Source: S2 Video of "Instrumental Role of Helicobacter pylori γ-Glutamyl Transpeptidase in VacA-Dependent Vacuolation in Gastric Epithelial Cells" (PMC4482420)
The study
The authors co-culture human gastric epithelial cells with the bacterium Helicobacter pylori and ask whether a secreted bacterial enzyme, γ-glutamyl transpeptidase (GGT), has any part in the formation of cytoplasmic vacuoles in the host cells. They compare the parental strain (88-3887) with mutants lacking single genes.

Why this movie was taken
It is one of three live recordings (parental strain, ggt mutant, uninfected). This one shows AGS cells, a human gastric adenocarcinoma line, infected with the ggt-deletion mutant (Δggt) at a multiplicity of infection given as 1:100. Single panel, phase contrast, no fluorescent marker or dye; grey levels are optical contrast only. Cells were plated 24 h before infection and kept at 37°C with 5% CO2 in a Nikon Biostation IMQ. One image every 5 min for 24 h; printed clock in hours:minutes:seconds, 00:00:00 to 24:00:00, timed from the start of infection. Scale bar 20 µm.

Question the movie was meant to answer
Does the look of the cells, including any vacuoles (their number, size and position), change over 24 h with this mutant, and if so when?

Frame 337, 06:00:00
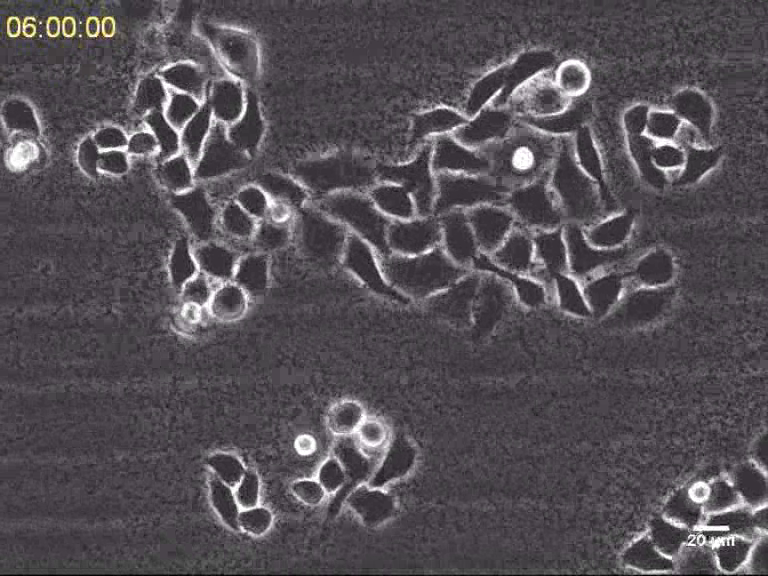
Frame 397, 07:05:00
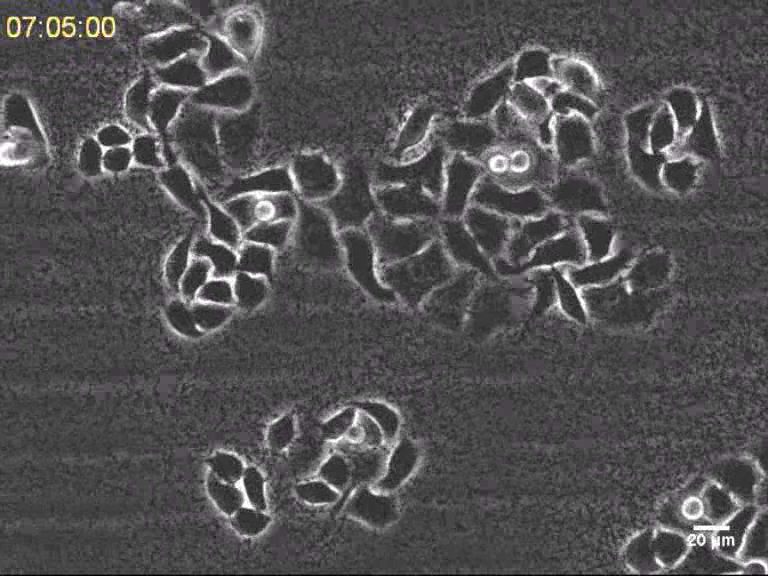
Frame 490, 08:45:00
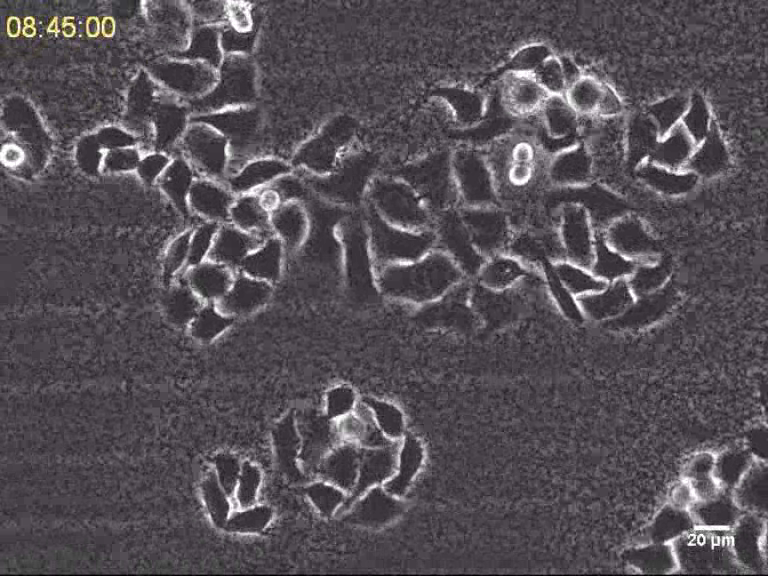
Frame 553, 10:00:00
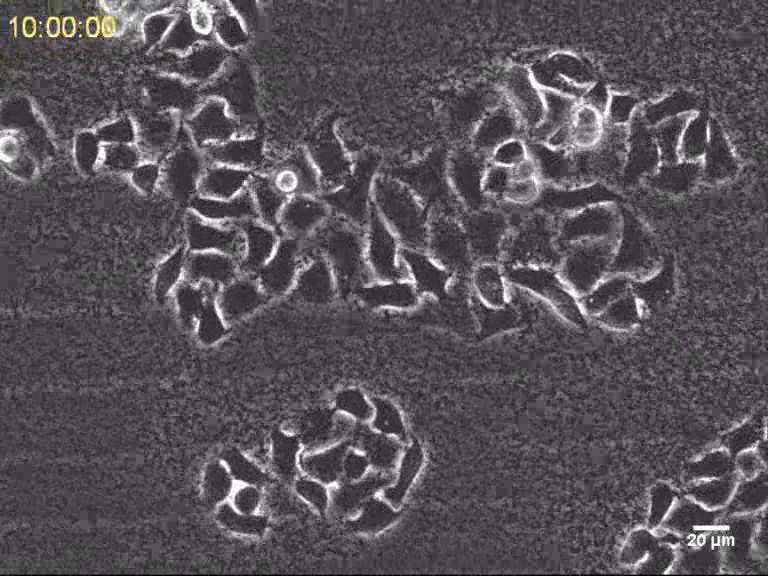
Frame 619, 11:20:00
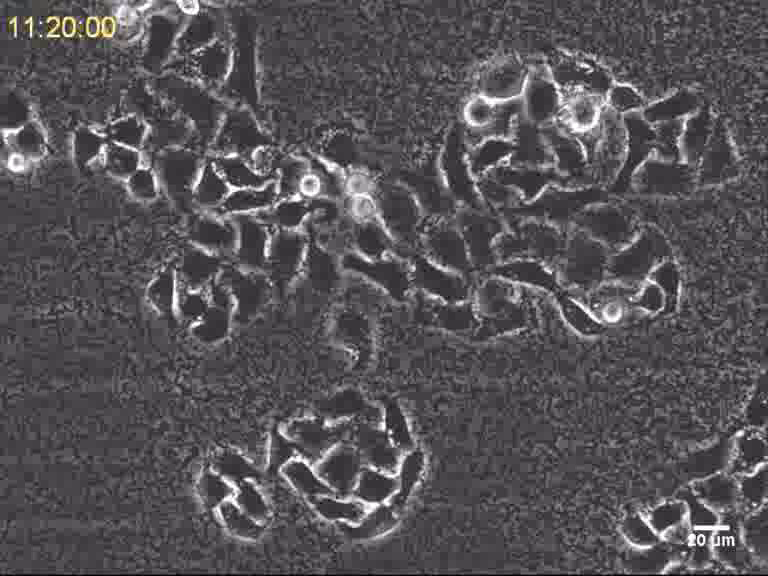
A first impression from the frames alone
A small sphere is carried for about 6 h inside the outline of a living cell, then fades where early vesicle-bearing cells appear. Seen: from about 6:00 to 11:50 one small, sharply ringed sphere, about 10 µm by the scale bar, is present in every sampled frame. It is surrounded by the dark cytoplasm of a cell that changes shape around it; this cell is angular at 7:40 and triangular with a pointed tail at 10:35-11:10. The sphere stays with the cell as the junction rearranges. It dims at 11:50, is at most a pale disc at 12:30 and is gone by 13:05, while neighbouring cells there gain vesicles from about 11:05. The notes treat rounded cells mostly as mitotic, slow to spread or overlying, and do not follow this one as a single object. Inference: it could be an unspread daughter riding on a neighbour, a cell-in-cell structure (entosis or emperipolesis), or an engulfed dying cell being digested. The notes report a sphere near here dividing at 12:10-12:20, so late division and flattening is a fourth option.

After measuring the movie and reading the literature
Newborn cell stays balled up, then spreads
In one case followed image by image, a small sphere that seemed to sit inside a living stomach cancer cell for six hours was one half of a cell that had just divided: it stayed round among its neighbours and then flattened into an ordinary cell.

The first reader saw a small ringed sphere carried within a living cell for about six hours, then lost. No depth, membrane or viability data exist, so whether it was ever inside another cell cannot be tested here. Its identity over time can.

The sphere is real and is one object, followed in every five-minute image from 6:26 to 12:02, with a steady ring about 9-10 µm across.

Its origin is a division. At about 5:16 one flat cell rounds up, cleaves and leaves two daughters by about 5:45. The left flattens at once. The right contracts to a bright ring and becomes the sphere; this link is by eye, because the tracker was poor until 6:26.

It does not vanish. Tracking backward from 12:48 meets the forward track at 11:52. The outline widens from about 9 to 14 pixels in radius, the centre darkens, and by 13:00 it is a flat polygonal cell. Its sister had passed through much the same look soon after birth. The weak point is 12:08-12:28, when the disc is faint and an outer ring brightens as the inner one fades.

For roughly 6:40-7:20 one outline seems to surround it. Later that outline resolves into two cells with the sphere over their join, and afterwards it sits at corners and borders. A count of borders reaching it gives two or more directions in 63 of 67 images, but 48 of 67 at a stricter threshold; it also counts the edge of a surrounding cell, and other spheres that later flatten score low. It supports a junction position without proving that the sphere lay on top.

Long-lived spheres occur in both other movies. Of 12 others viewed, three show both the division and a flat cell at the end, two in this movie and one in wild-type infection. In uninfected cells no birth was seen among four, and one sphere clearly ended as a flat cell; the rest were unresolved or still round. So loss of GGT is not needed for the sequence, and round-to-flat settling occurs without infection; rates were not compared.

The source paper's passages and figures from these recordings (Fig 1, S2 Fig A-C) show such bright cells without comment. Nearest known is PMC4696517, where confined cells rise to divide and daughters return. Mitotic entosis (PMC5505699) and live exit in 4 of 13 entotic MCF7 cells (PMC5624876) are the cell-in-cell relatives.

Most likely (about 88%) this is one daughter cell slow to respread, cause unknown and of low interest.

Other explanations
1. Cell-in-cell (entosis or emperipolesis) with live exit, about 8%. For: just-divided cells are those that enter hosts in mitotic entosis (PMC5505699); live exit occurs (4 of 13 in MCF7, PMC5624876); the single-outline look at 6:40-7:20. Against: the apparent host at 7:05-8:10 separates into two cells with the sphere over the join; ring radius is steady. Host nuclei and vacuole space are not resolved here, so their absence is not evidence.
2. Engulfed dying cell being digested, about 1%. Against: constant size, ends as a spreading cell.
3. Different spheres in succession, or a new cell arriving at f675, about 3%. Against: forward and backward tracks meet; the other nearby round cells, daughters of the division at f603-609, are separately visible and flatten to the right by f647 and f667. For: the disc is faint at f655-671.
4. A second division of the sphere at 12:10-12:20. Against: one disc and one flat cell result; the doublet beside it (f609-635) comes from another cell that rounds at f591-603.
5. A causal link with vesicle appearance: no support. The sphere does not disappear, so there is nothing to link; not tested further.
6. Video artefact: compression blocks occur (f679) but would not produce an object tracked through 67 images.

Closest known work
Nearest: PMC4696517 (passages opened). MDCK cells escape tight confinement upward to divide and both daughters then move back between the pillars. Same: rounding, division and return to the layer. Differs: micropillars, both daughters. Left as new: only one AGS daughter taking about 6.5 h while its sister spreads at once.
PMC5505699 (passages opened): mitotic entosis in adherent epithelial cells; dividing or just-divided cells enter neighbours and most die. Differs: this cell spreads alive and enclosure is not shown.
PMC5624876 (passages opened): entosis in adherent A431/MCF7; inner cell exits in 4 of 13. Differs: enclosure proven by SEM there.
PMC7563411 (passages opened): review stating inner cells can leave alive.
PMC7614879 (abstract opening only): respreading after mitosis altered by Ras.
Searches for cell-in-cell in AGS with H. pylori, and for delayed daughter spreading, returned no matching case; the searches were few and limited to titles and abstracts.

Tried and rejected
First scale-bar and tracker script crashed; redone as checks. The forward tracker lost the dimming ring at f655 and jumped to bright debris; replaced by a backward track. First ring census gave no output; the second used file frames as time, which is wrong because they are unevenly spaced in clock time; redone on distinct 5-min images. A fixed-threshold border count had no control and counted three borders even in the single-outline window; redone relative to ring contrast with other spheres as comparison, which showed that it depends on threshold and movie and cannot by itself tell on top from inside. A possible uninfected cell-in-cell, the S3 sphere concentric with a host that rounds and divides at 18.1-18.5 h, was not resolved; it could equally lie on top. An earlier draft said that division products were seen to wait and spread in all conditions; narrowed, since no uninfected birth was seen.

